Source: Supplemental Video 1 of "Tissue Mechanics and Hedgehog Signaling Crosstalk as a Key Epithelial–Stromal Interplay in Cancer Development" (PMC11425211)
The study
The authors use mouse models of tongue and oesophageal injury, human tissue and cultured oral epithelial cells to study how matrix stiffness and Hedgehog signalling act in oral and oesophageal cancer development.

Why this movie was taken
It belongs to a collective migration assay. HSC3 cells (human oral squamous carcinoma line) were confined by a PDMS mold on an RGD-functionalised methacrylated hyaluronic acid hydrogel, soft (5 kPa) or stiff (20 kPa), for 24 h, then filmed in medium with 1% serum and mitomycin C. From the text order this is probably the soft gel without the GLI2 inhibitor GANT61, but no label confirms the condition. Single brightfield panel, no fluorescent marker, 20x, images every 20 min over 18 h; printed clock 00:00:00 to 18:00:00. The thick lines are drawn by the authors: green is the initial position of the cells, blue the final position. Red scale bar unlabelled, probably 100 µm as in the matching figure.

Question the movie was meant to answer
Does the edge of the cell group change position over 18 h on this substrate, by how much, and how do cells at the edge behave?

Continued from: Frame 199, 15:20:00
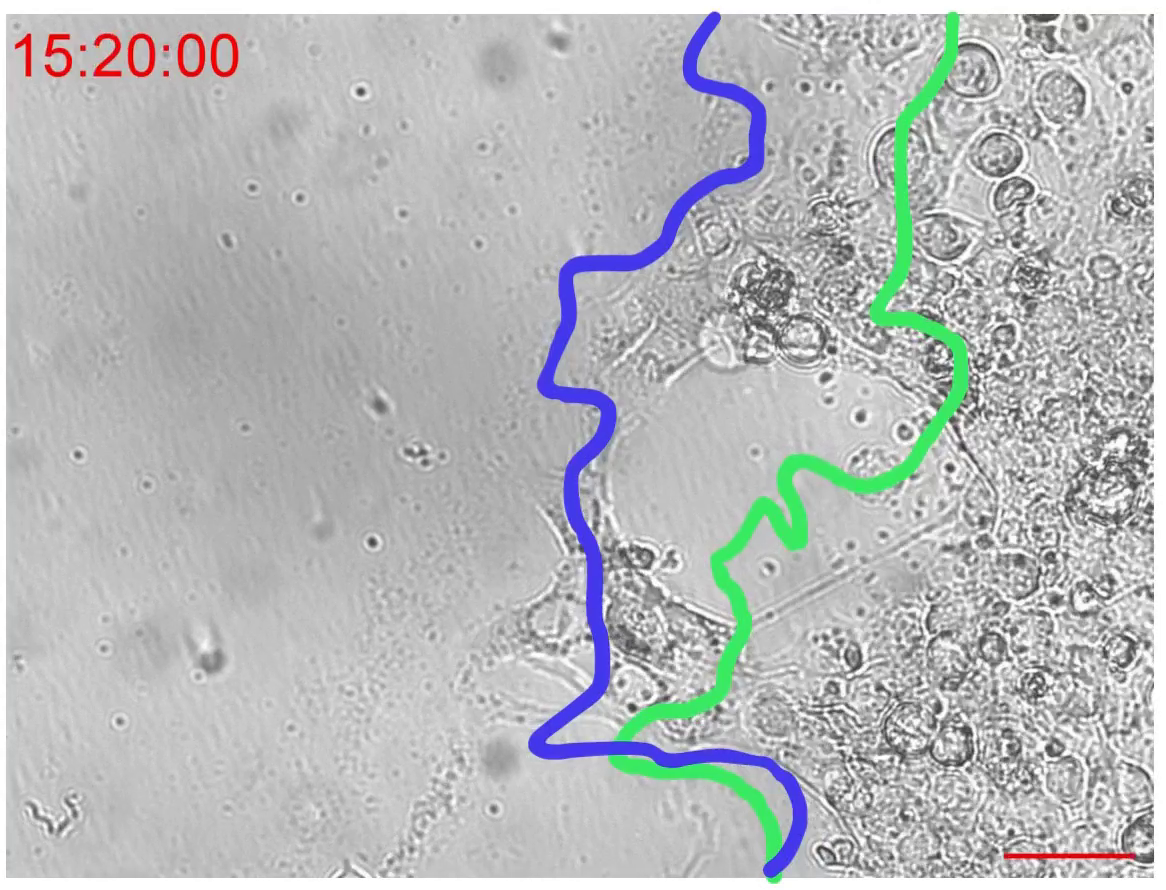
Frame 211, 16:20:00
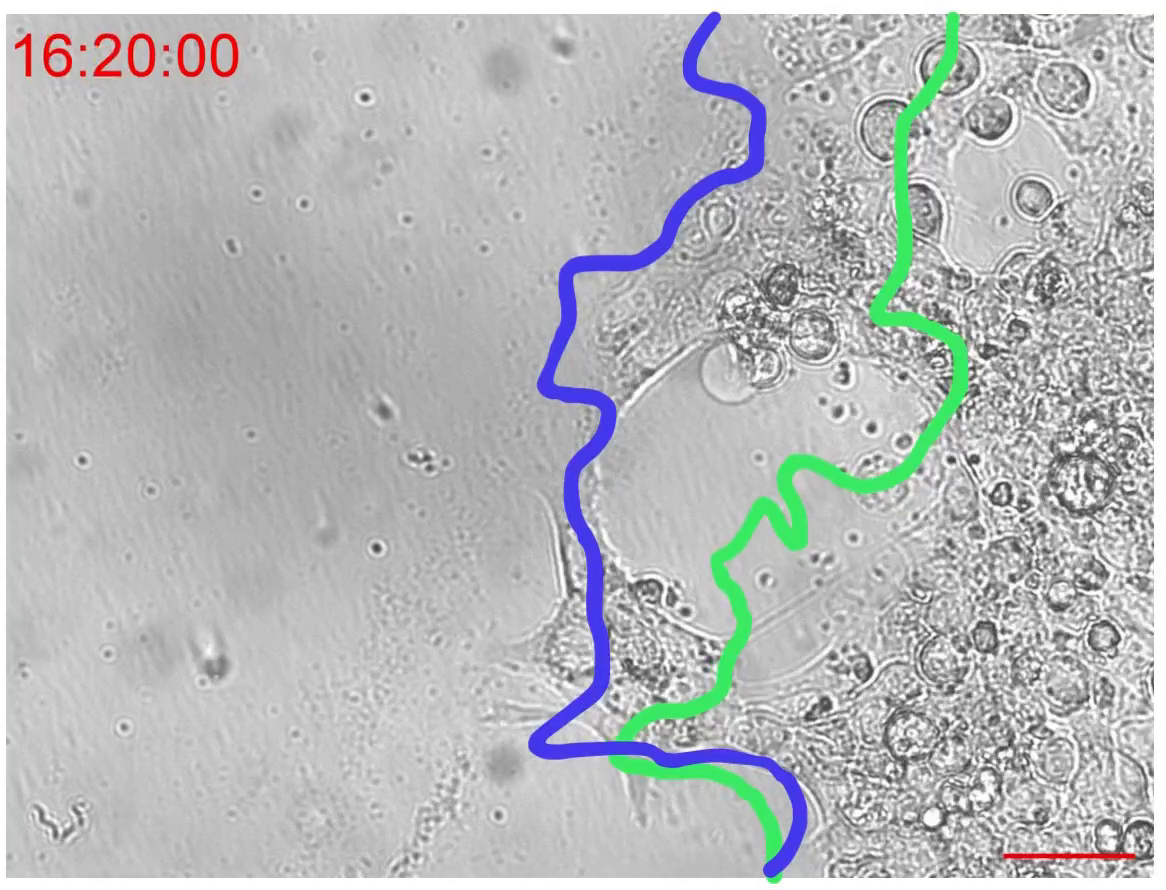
The tear behind the original edge keeps opening. Smooth round cells near the upper edge border the small clear patch, which widens steadily to 16:20, leaving one of them nearly isolated inside. Neighbours probably pull apart where these rounded cells have weak gel adhesions and junctions. Cell loss or contraction of the surrounding sheet could also contribute, so tearing does not require direct pulling by the front. Deeper in the lower sheet, a cell breaks into bright blebs by 16:00, probably another death.

The inner border of the older openings largely keeps its cytoplasmic cover. The dark strand there fades and shortens after 15:40, favouring a stretched process that releases over a lasting contractile cable. The cord also becomes faint and gently curved, suggesting lost tension, while the bay opening's outer rim thins and moves slightly outward.

At the protrusion, the triangular cell draws back toward the final outline and its ribbed sheets shrink to thin spikes, probably retraction fibres; the expected loss of that extra ground has begun. A clear bleb on the dying clump swells.

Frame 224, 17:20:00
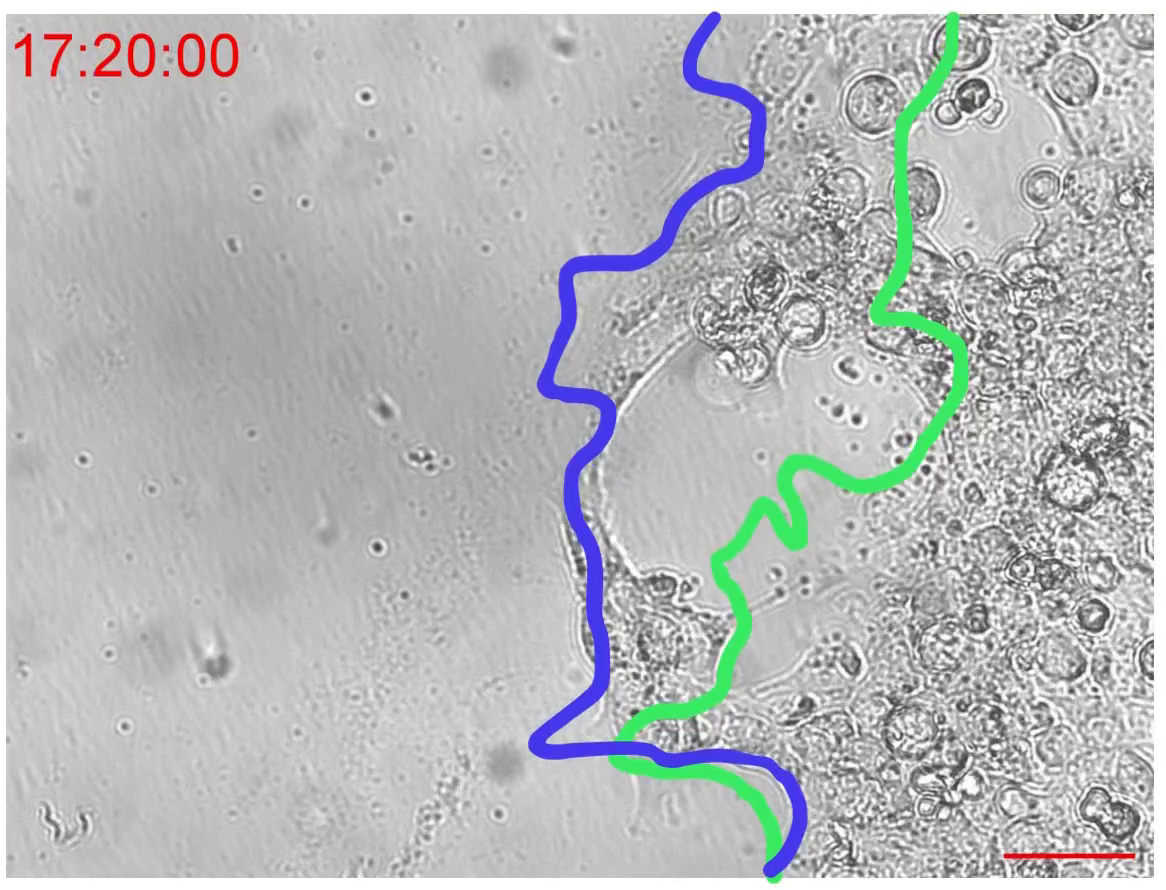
The outer ground gained at the protrusion is lost, as expected. Its triangular cell pulls back mainly between 16:40 and 17:00, the fringe of spikes goes with it, and by 17:20 granular bodies lie near or behind the final outline, with a thin process laid along it. Front adhesions probably release while actomyosin retracts the cell. The outline's low tip no longer holds a clear cell, so either a very thin process remains or that tip overstates the advance.

Behind the original edge, another cell dies: a round cell bordering the new patch is smooth at 16:20, shrunken and blebbed by 16:40, and a small cluster of pieces by 17:00. This fits apoptosis. The patch was already widening before this death and goes on at about the same pace, so loss of the cell did not start the tear; poor attachment may underlie both. The isolated round cell shifts toward the patch's inner border without spreading.

The older clump's large bleb keeps its outline until 17:00 and is a faint remnant by 17:20, consistent with rupture or deflation.

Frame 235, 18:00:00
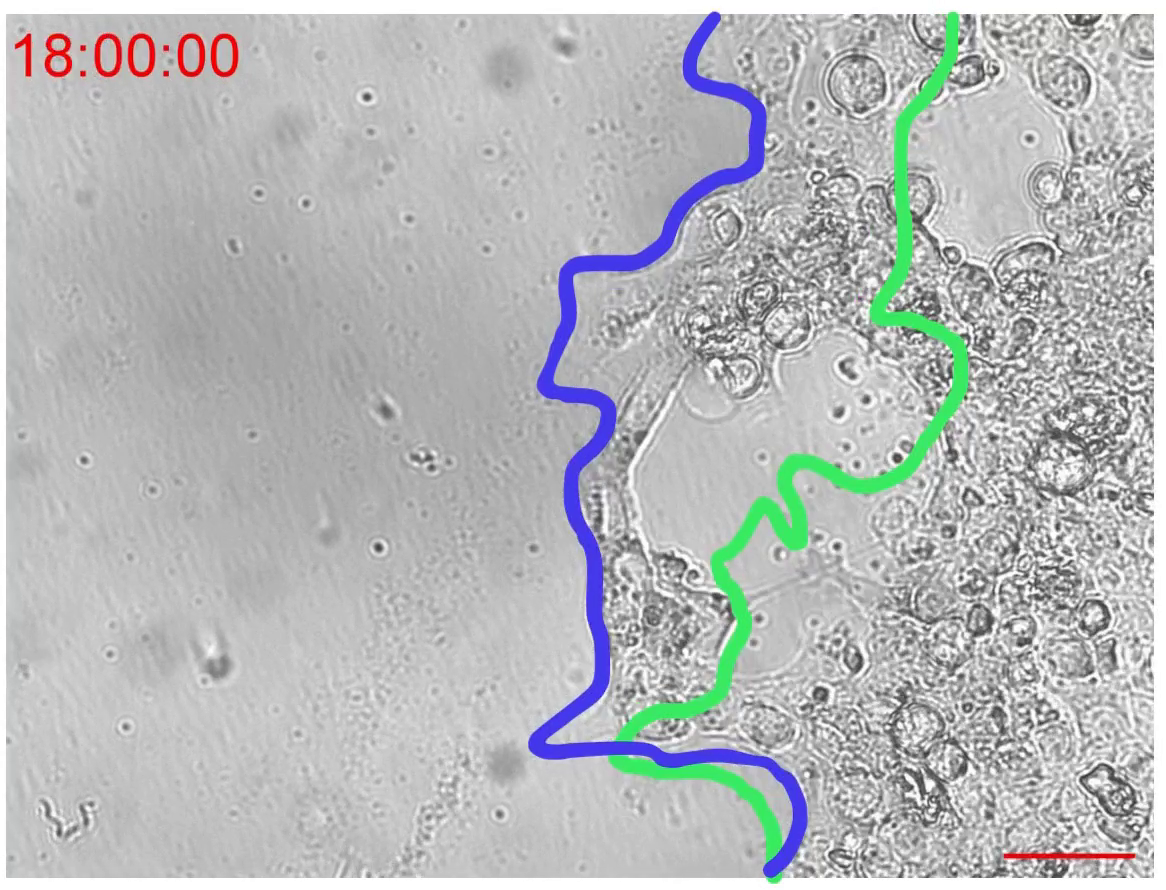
The front strand recoils in the last frames. Its outer rim around the bay opening moves back toward the sheet, mostly after 17:40, changing from a smooth arch to an angular border. The cells there form a broader band, and the thin process that lay along the final outline disappears. Front adhesions probably release while rear ones hold, although inward spreading of the strand could contribute. Across the opening, cytoplasm around the cord's inner end thins to a few branched strands, so the earlier cover there is partly lost.

The remains of the latest dead cell shift to the upper patch's border, and the patch is wider than at 17:20.

Over 18 h the edge therefore moves outward unevenly: the outlines lie about 60–240 µm apart by the shortest distance if the bar is 100 µm, and the lowest stretch ends slightly behind its start. Many rounded cells would then measure 30–40 µm, so the bar may be nearer 50 µm and these distances half as large. Cells behind the margin also moved outward, so the tissue does shift as a body; yet bare openings behind the front and an empty low tip mean that the outline overstates cohesive advance. One condition alone cannot show how stiffness or GLI2 contributes.

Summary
HSC3 carcinoma cells gain ground unevenly. An edge cell flattens a thin lamella onto the gel, its body follows, then it either holds or retracts. Elsewhere this runs on Arp2/3 actin, RGD-bound integrins and actomyosin; none is labelled here. Behind the margin the crowded sheet also drifts toward the free edge, at about 6 µm/h over the first 8 h if the bar is 100 µm, later less steadily and partly along the edge. Push from crowding and pull from the front cannot be separated.

Spreading begins at scattered edge cells by 01:20, and the bay responds only after about 02:00. A spindle-shaped leader stretches ahead from 03:40, appears to lose its tether by 08:40 and leaves view by 09:20. At least six cells break into blebs or pieces, at the margin and inside the sheet, between 03:20 and 16:40, consistent with apoptosis.

From 08:20, openings form behind the front. Those near the protrusion enlarge unevenly, separated by a taut cord by 13:00. Border cells partly re-cover them at 11:20–12:00 and from 15:00, but neither repair lasts. Another opening starts behind the original upper edge by 14:40 and widens to the end. Outward traction may exceed cohesion, with poor attachment and cell loss contributing. Some outer ground is lost by 17:20, and the front strand recoils by 18:00.

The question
Partly answered. Comparing 00:00:00 with 18:00:00, most of the edge moves outward. The drawn outlines are about 60–240 µm apart by the shortest distance if the bar is 100 µm, while the lowest stretch ends slightly behind its start. Rounded cells would then be 30–40 µm wide, large for this line, so the bar may be nearer 50 µm and the distances half as great.

Edge behaviour is clearer: 04:40 shows independent extension, 10:00 and 14:20 show cords and openings, and 18:00 shows a front strand with bare gel behind it, including gel that cells once covered. The interior follows outward, so some advance is shared, but outline displacement overstates cohesive advance, and the low tip holds no clear cell at the end. Mitomycin C makes division an unlikely driver. One field of unconfirmed condition cannot show effects of stiffness or GLI2.

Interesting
1. The sheet tears behind its advancing front (08:20–18:00). Traction may outpace junction strength or the supply of cells, since mitomycin C blocks replacement. In MDCK monolayers on soft substrates, local stresses where cell alignment is disrupted can also open holes spontaneously [PMC13469578]. I am sure of the openings, less of the cause. A companion movie of a similarly crowded sheet shows no comparable lasting opening, while another shows cords and openings, but neither is labelled by condition. Traction force microscopy with E-cadherin imaging, with and without mitomycin C, would separate these; laser-cutting the cord would test its tension.

2. Dying cells' remains persist beside living neighbours; the clump in the bay stays from 06:20 to the end. Clearance may be poor, or these cells may lie above the sheet. Death is likely, its type uncertain. A caspase-3 reporter, a membrane-permeability dye and labelled corpses in three dimensions would test this, with serum and mitomycin C varied.

3. One leader appears to escape alone, while its would-be successor turns back (09:00–11:00). Junction release may decide which cells leave. Confidence is moderate for escape, low for mechanism, with one case each. Sparse membrane labelling with junction and Rac reporters, tracked across many fields, would test it.

